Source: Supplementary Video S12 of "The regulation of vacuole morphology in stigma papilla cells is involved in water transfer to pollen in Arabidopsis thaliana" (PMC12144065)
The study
Papilla cells are the long cells on the stigma that supply water to pollen landing on them. The authors film vacuoles in living papilla cells, with and without pollen, after chemical treatments and in a mutant, and measure pollen hydration.

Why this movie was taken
It shows a pollinated papilla cell of the rop2-1 mutant, which lacks normal ROP2, a Rho-like GTPase linked to pollen hydration by earlier work. It is to be compared with unpollinated rop2-1 cells and with wild-type (Col-0) cells. Green is GFP targeted to the tonoplast, the vacuole membrane (AtS1pro-TTS::GFP, stigma-specific promoter). Magenta is the mCherry channel; the pollen, Col-0 background, carries the plasma-membrane protein PIP2a::mCherry and was applied by hand. Single panel, confocal; the paper uses the middle slice of three, 2 µm apart. Filming began 3 min after pollination; 60 frames, 10 s apart, printed clock 0 to 590 s. Scale bar 10 µm.

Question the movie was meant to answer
What do the vacuoles of a rop2-1 papilla cell do, in shape and movement, during the ten minutes filmed after pollination?

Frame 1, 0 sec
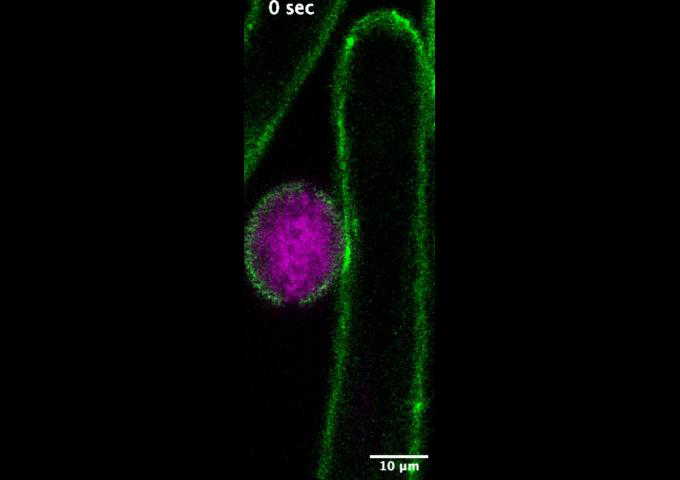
The papilla is holding almost all of its water in one large central vacuole, with the cytoplasm squeezed into a thin layer under the wall. Its tonoplast-GFP runs as a nearly continuous line along both flanks and around the dome-shaped tip, while the lumen is dark and crossed by no strands in this plane. That form suits a turgid papilla, so rop2-1 shows no gross vacuole defect at this point. It is not the only starting form, because the unpollinated rop2-1 cell of this study already carries many folds in its first frame.

A dry pollen grain has to draw water from the papilla through its contact site, and the vacuole is the obvious reservoir. In Brassica rapa, compatible pollination brings actin polymerisation with an apical vacuole network, suggested to support hydration (PMC13001006). ROP GTPases commonly organise actin and vesicle traffic, so the mutant tests whether the vacuole's response to pollen needs ROP2.

The Col-0 grain, already three minutes on the stigma, sits against the flank and is only slightly oval, about 17 by 21 µm, a length-to-width ratio near 1.3. Mature dry Arabidopsis grains start near 2 and hydrate fast until about 1.4 (PMC7210763), so this one has probably taken up most of its water before filming. Its granular rim in the GFP channel is probably exine autofluorescence. Beside the contact, the tonoplast is brighter and a short second membrane lies just inside it, perhaps a fold or a small cytoplasmic pocket. One frame cannot show whether pollen caused this, since bright spots also occur at the tip and lower flank.

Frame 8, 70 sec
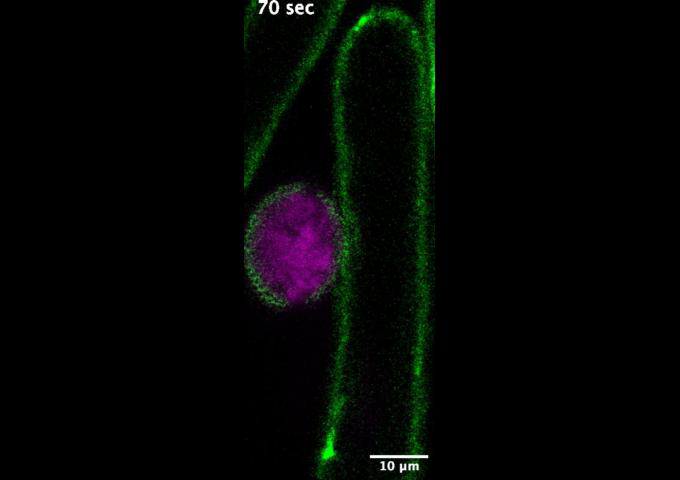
The rop2-1 papilla keeps its single large vacuole, but the thin layer around it is moving. By 50 s a dense clump of tonoplast-GFP appears on the pollen-side flank, well below the grain. It becomes a wedge with a tapering tail at 60 s and sits slightly nearer the tip by 70 s, having moved only a few micrometres. It is probably folded or bunched tonoplast carried with a pocket of cytoplasm along actin, so losing normal ROP2 has not abolished this movement. Membrane sliding into the focal plane could also contribute.

The bright membrane at the pollen contact does not last: it becomes diffuse by 10 s, partly returns at 40 s, then fades again. It therefore looks like passing traffic, as do the shifting spots at the tip, and not a structure held there by pollen. No strands cross the lumen. The grain has not measurably rounded or swollen, and its dimmer PIP2a-mCherry may be bleaching.

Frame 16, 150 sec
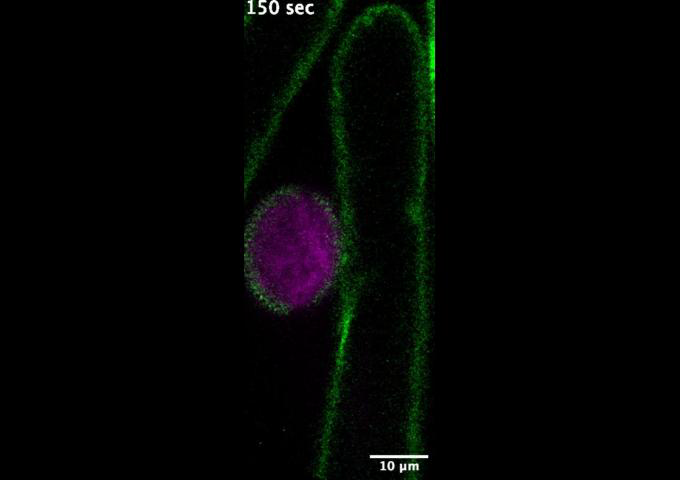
The rop2-1 papilla is moving tonoplast along its lower flank toward the pollen contact, where it gathers just below the grain. At 80 to 90 s the lower clump thins and a tail peels off tipward. By 100 s a compact bright spot sits beside the lower edge of the grain, about 20 µm ahead, while remnants of the clump stay behind. That jump could be fast transport or a separate fold coming into focus. A second streak, lying between them at 120 s, sits 4 to 6 µm nearer the tip at 130 s and joins the material below the grain. About 0.5 µm per second is a plausible rate for actin-myosin streaming, so at least part of this membrane was probably carried there.

Bright membrane then stays in this region to 150 s, changing between spot and streak, so it lingers longer than earlier bright patches. A faint haze also reaches a few micrometres into the lumen at 150 s, perhaps an obliquely cut fold. Pollen need not be the cause: a similar spot becomes a shallow bulge on the opposite flank at 140 to 150 s.

The vacuole remains single, without clear strands. The grain's patchy mCherry signal shifts, suggesting its contents are moving, but it stays oval.

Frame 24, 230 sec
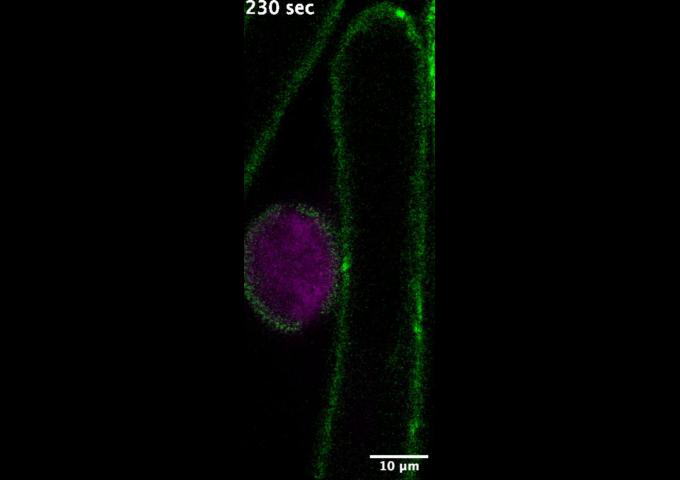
The rop2-1 papilla keeps shifting small folds of tonoplast through its peripheral cytoplasm, and no single site holds them. The streak just below the pollen contact persists through 180 s, weakens over the next 20 s and is gone by 220 s, so the lingering activity noted earlier was temporary too. A compact spot appears beside the grain at 190 s, sits about 2 µm nearer the base at 200 s, dims, and a bright spot is there again at 230 s.

The far flank is just as active: its shallow bulge disappears, a clump juts into the vacuole near the base at 180 s and largely flattens within 10 s, and spots then spread along that side and the tip. Cytoplasmic streaming probably moves this membrane, apparently without normal ROP2 and without a clear bias toward pollen, though folds crossing the focal plane could mimic travel.

The vacuole stays single. The grain slips about 2.5 µm toward the papilla base while the papilla itself stays put. Its long axis is now about 1 µm longer than at the start, at 21.6 µm, which could be a last small uptake of water or a slight roll of the moving grain. It does not round up any further.

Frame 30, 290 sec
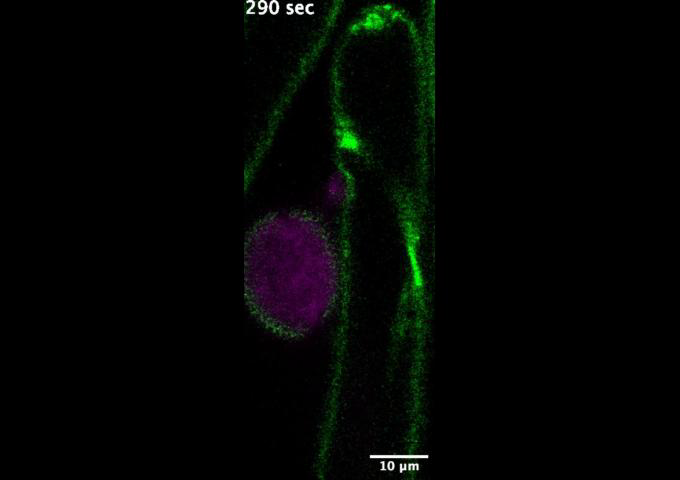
The rop2-1 papilla now reorganises its tonoplast strongly, just as a small PIP2a-mCherry body appears against it, beyond the grain's tipward edge. Faint at 260 s and distinct by 280 s, this body is about 3 to 4 µm wide, and the papilla's tonoplast bends inward around it. A weak haze of the same label joins it to the grain, so it is probably this grain's young tube pressing into the papilla wall, though blur from two bright neighbours could add to the haze. Emergence a little over 7 min after pollination is early: in one live-imaging study germination began at 12 min and averaged about 20 min (PMC7210763). The grain must already have held enough water to germinate on a rop2-1 papilla.

Tonoplast bunches just tipward of the body at 280 s and becomes a dense clump jutting into the vacuole by 290 s. Membrane also gathers at the tip from 250 to 260 s, and a far-flank streak shifts tipward, then thickens. A faint oblique haze now runs between the flanks, perhaps the first transvacuolar strand or sheet. Such folding evidently does not require normal ROP2, but its coincidence with the body does not prove pollen triggered it.

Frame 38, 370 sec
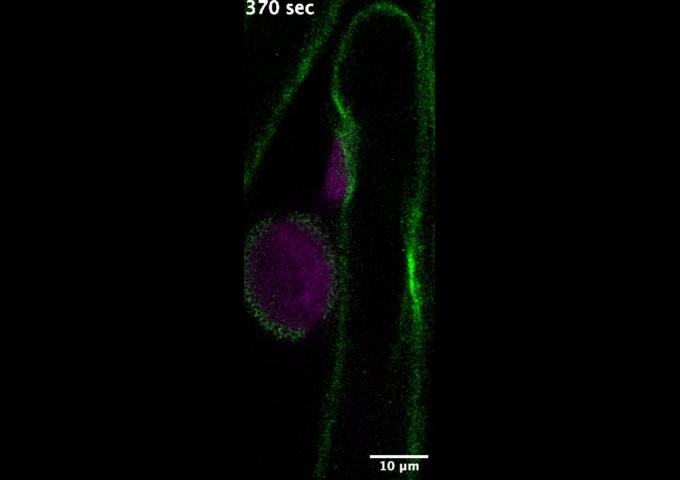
The rop2-1 papilla is being deformed by a growing pollen tube. The PIP2a-mCherry body lengthens along the flank from about 6 to 13 µm, its tapered end advancing roughly 7 µm toward the papilla tip in 80 s, while its base stays beside the grain and the weak label joining it to the grain persists. A smooth advance from a fixed base makes an unrelated out-of-focus grain unlikely. In Arabidopsis, tubes grow between layers of the papilla wall and indent it inward (PMC7462616). The tonoplast bends further inward here in the same way, and by 360 s spreads into a diffuse sheet beside the tube, probably membrane wrapped obliquely around it.

The remodelling stays mobile. The dense clump loosens at 300 s, breaks into patches along the flank by 320 s, brightens at the tube's leading edge at 340 s, then smooths. The tip folds shift and are gone by 320 s, as is the haze across the lumen, so no lasting transvacuolar strand formed. The far-flank streak persists, briefly knotting at 320 to 330 s. A neighbouring papilla also shows passing spots, so these movements need no local tube. The grain no longer enlarges, and it stays slightly oval.

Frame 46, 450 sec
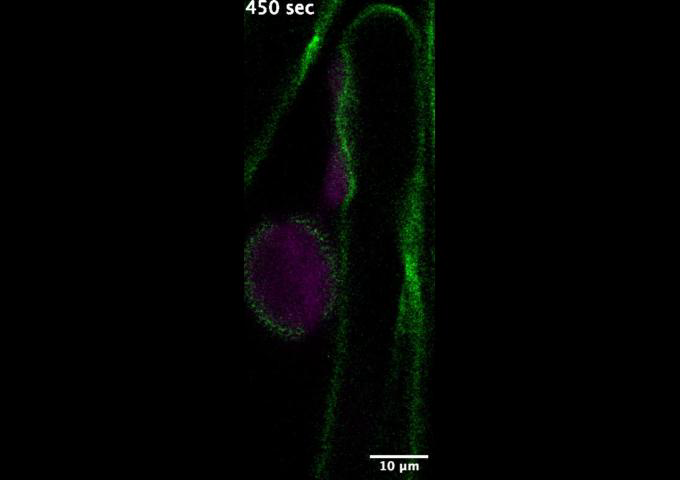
The rop2-1 papilla is now indented along more of its pollen-side flank, as the pollen tube advances toward the tip. From about 400 s faint PIP2a-mCherry extends ahead of the bright basal part, and its leading end moves steadily to lie about 26 µm from the tube's base by 450 s. This is one continuous tube, advancing about 13 µm in 80 s, faster than in the previous 80 s. Its middle stays weakly labelled, probably because it curves slightly out of plane, while the front brightens from 440 s as it returns to focus, so some apparent speed may be the tube entering the plane. The tonoplast bends inward beside the new length.

Membrane folding is just as vigorous on the far flank, away from the tube. Its streak doubles at 380 s, thins, kinks at 420 s, condenses into a clump about 3 µm wide with a forked tail by 440 s, then spreads into a broad sheet by 450 s. Streaming cytoplasm probably gathers and releases these folds. At 440 s a thin strand about 7 µm long crosses part of the lumen below the dome, but is gone 10 s later, so this one is brief. The grain shortens slightly, by about 1 µm since 370 s, perhaps because its contents are moving into the tube.

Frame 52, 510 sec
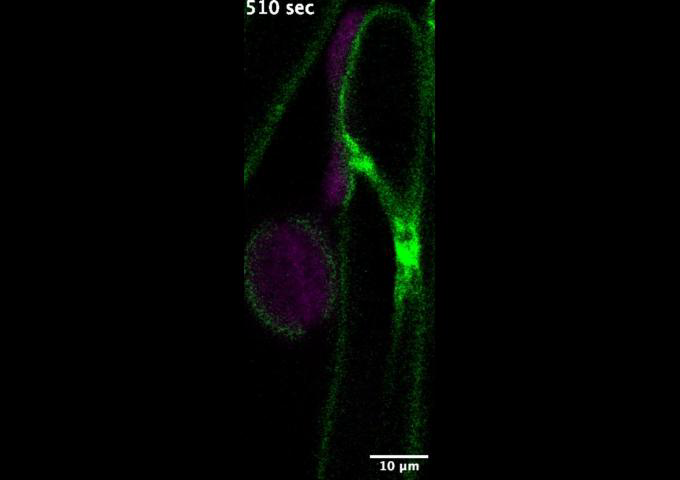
The rop2-1 papilla now builds a transvacuolar bridge, its most extensive tonoplast change so far. From the far-flank sheet, membrane extends obliquely into the lumen at 470 s, and a faint line reaches the pollen-side flank by 480 s. The line is diffuse at 490 s, then a clear band about 17 µm long by 500 s, with dense clumps at both ends by 510 s. It is probably a cytoplasmic strand or sheet lined by tonoplast and supported by actin. It seems to divide the vacuole, but such sheets can leave gaps, and in tobacco cells apparently separate cavities proved to be one vacuole (PMC1190192). A dark gap about 2 µm wide in the far clump may be a membrane-bound pocket.

The bridge joins the flank beside the tube, but the tip is changing too. The tonoplast under the dome sinks inward by about 5 µm between 460 and 490 s, splitting off a pocket beneath the tip that largely clears by 510 s. Meanwhile the tube's front advances about 8 µm and reaches the shoulder of the dome by 500 s, so it may have displaced the tonoplast there, though the movie cannot separate that from streaming. The unpollinated rop2-1 cell of this study also forms broad oblique sheets across its lumen, so a bridge does not need a tube. The grain does not swell.

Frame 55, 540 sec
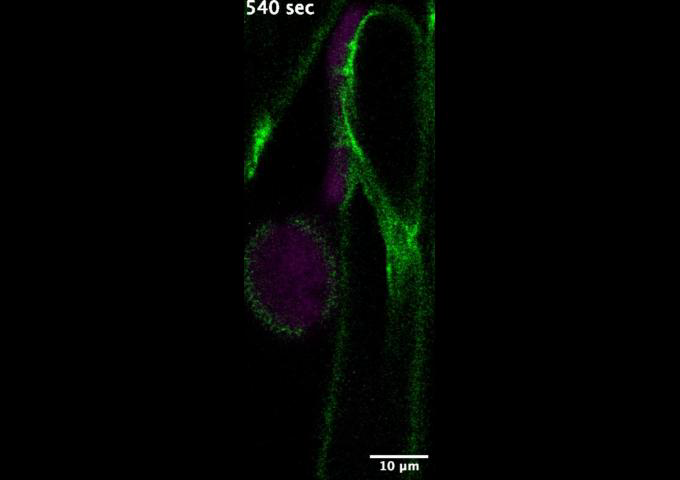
The rop2-1 papilla keeps its transvacuolar bridge while membrane redistributes through it, so this is a lasting but fluid structure. The dense far-flank clump and its dark gap are gone by 520 s, when tonoplast-GFP instead brightens along much of the band. By 530 to 540 s the far end has relaxed into a broad, diffuse wedge, probably a cytoplasmic sheet cut obliquely. With the bridge in this plane for about 40 s, actin support is plausible, though not shown.

At the other end, the bright material shifts into the angle beside the tube at 530 s, and by 540 s folds appear up to 15 µm further tipward. The hazy zone outside this inner tonoplast carries weak PIP2a-mCherry and links the tube's two bright parts, so it is probably the tube's out-of-focus middle with tonoplast draped over it, perhaps with a little cytoplasm. The folds could be streaming along the tube, or separate membrane entering focus. A neighbouring papilla also gathers a clump, again arguing that such bunching needs no adjacent tube. The tube's front now lies at the papilla tip, at the edge of the view, so further growth cannot be followed. The grain does not swell.

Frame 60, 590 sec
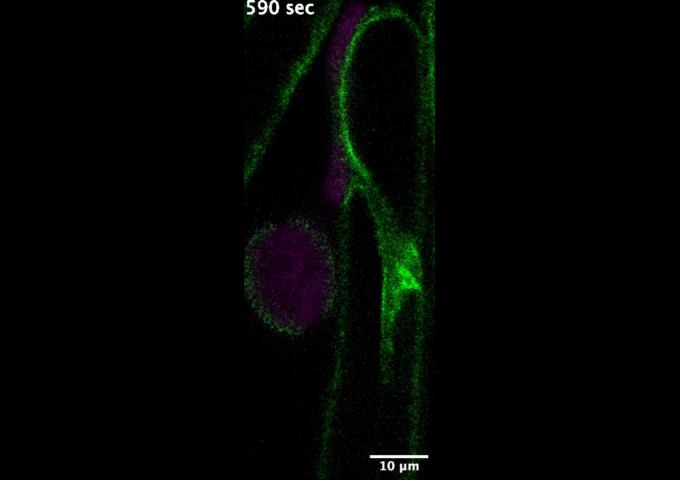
The rop2-1 papilla ends the movie with its transvacuolar bridge intact and its far end still being remodelled. The diffuse wedge there extends toward the papilla base and, from 570 s, splits around dark lumen. A short bright bar anchors it to the far flank and thickens into a forked clump by 580 s, while a tail about 2 µm wide reaches roughly 18 µm baseward within the lumen by 590 s. The tail is probably the edge of a cytoplasmic sheet pulling off the flank or rotating into focus, with membrane gathering where it stays attached.

On the tube side, bright folds shift toward the bridge junction until 570 s, then smooth out, and the neighbour's clump disperses too. The tube still spans the flank from beside the grain to the papilla tip, where it meets the edge of the view, so its growth can no longer be judged. The grain is now about 20 µm long, slightly shorter than before the tube emerged, and still slightly oval.

Over ten minutes, this vacuole progressed from local folds to a bridge lasting about 90 s. Losing normal ROP2 therefore does not block tonoplast remodelling, and the unpollinated rop2-1 cell folds and bridges its vacuole too. Whether the mutation alters rate or extent needs matched, replicated Col-0 cells.

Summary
A papilla stores water in its central vacuole, and a thin, streaming layer of cytoplasm around it probably moves and folds the tonoplast. In this rop2-1 papilla, one smooth vacuole filled the cell at 0 s. From 50 s, small clumps and streaks of tonoplast formed and dispersed on both flanks, with no lasting bias toward the grain (150 to 230 s). A pollen tube labelled by PIP2a-mCherry emerged beside the grain from 260 to 280 s and grew as one continuous tube along the flank to the papilla tip by about 500 s, about 27 µm in 200 s. The tonoplast bent inward along it. Membrane meanwhile gathered on the far flank, then extended across the lumen from 470 s, forming a clear bridge by 500 s, probably cytoplasm on actin. It lasted to 590 s, while its far end spread into a branched sheet with a baseward tail. The grain was already nearly round at the start (length-to-width about 1.3). It lengthened by about 1 µm before the tube emerged and shortened by nearly 2 µm as the tube grew.

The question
The movie answers the question partly. It shows clearly that this rop2-1 vacuole stays mobile and changes shape after pollination: from a smooth outline (0 s), through transient folds (50 to 450 s), to indentation beside the tube (370 s) and a persistent transvacuolar bridge (500 to 590 s). Normal ROP2 is therefore not required for these movements. It does not show that pollen caused them: far-flank and neighbouring-cell membranes also moved, and the unpollinated rop2-1 cell of this study forms folds and long oblique sheets as well. A pollinated cell with normal ROP2 (35Spro-TTS-GFP) likewise shows changing folds and strands. These are single cells in one plane, which cannot separate streaming from folds entering focus, so a change in rate needs matched, replicated cells. Hydration cannot be judged here, since most of it probably preceded filming; the grain on the normal-ROP2 cell went from a ratio of about 1.4 to 1.15 within 160 s of its movie.

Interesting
First, the tube grows toward the papilla tip, away from the style, and is visible about 7 to 8 min after pollination, while in one study Arabidopsis germination began at 12 min (PMC7210763). Its advance, about 8 µm per minute in this plane, also exceeds the 2.4 µm per minute reported there. Most tubes on wild-type papillae go straight to the base, and upward growth is rare even on softer katanin mutant walls (PMC7462616). Yet a geometric model lets tubes starting near the pole cross over it before descending (PMC12148235), so a wall defect need not be the cause. I am confident of the direction and fairly confident that the tube comes from this grain. Z-stacks in Col-0 and rop2-1, followed past the tip, with a wall stain, would test this.

Second, the grain shifts about 5 µm baseward and slightly away from the flank, mostly before 370 s and partly before the tube is visible. An emerging tube might push it, though weak adhesion or rolling could too (low confidence). Tracking grains against germination time, plus adhesion assays, would help.

Third, the bridge joins the flank beside the tube. It could route cytoplasm or vesicles there, or carry the nucleus (speculative). Actin and nuclear markers, with latrunculin, would test this; photobleaching a lumenal dye would show whether the vacuole remains continuous.

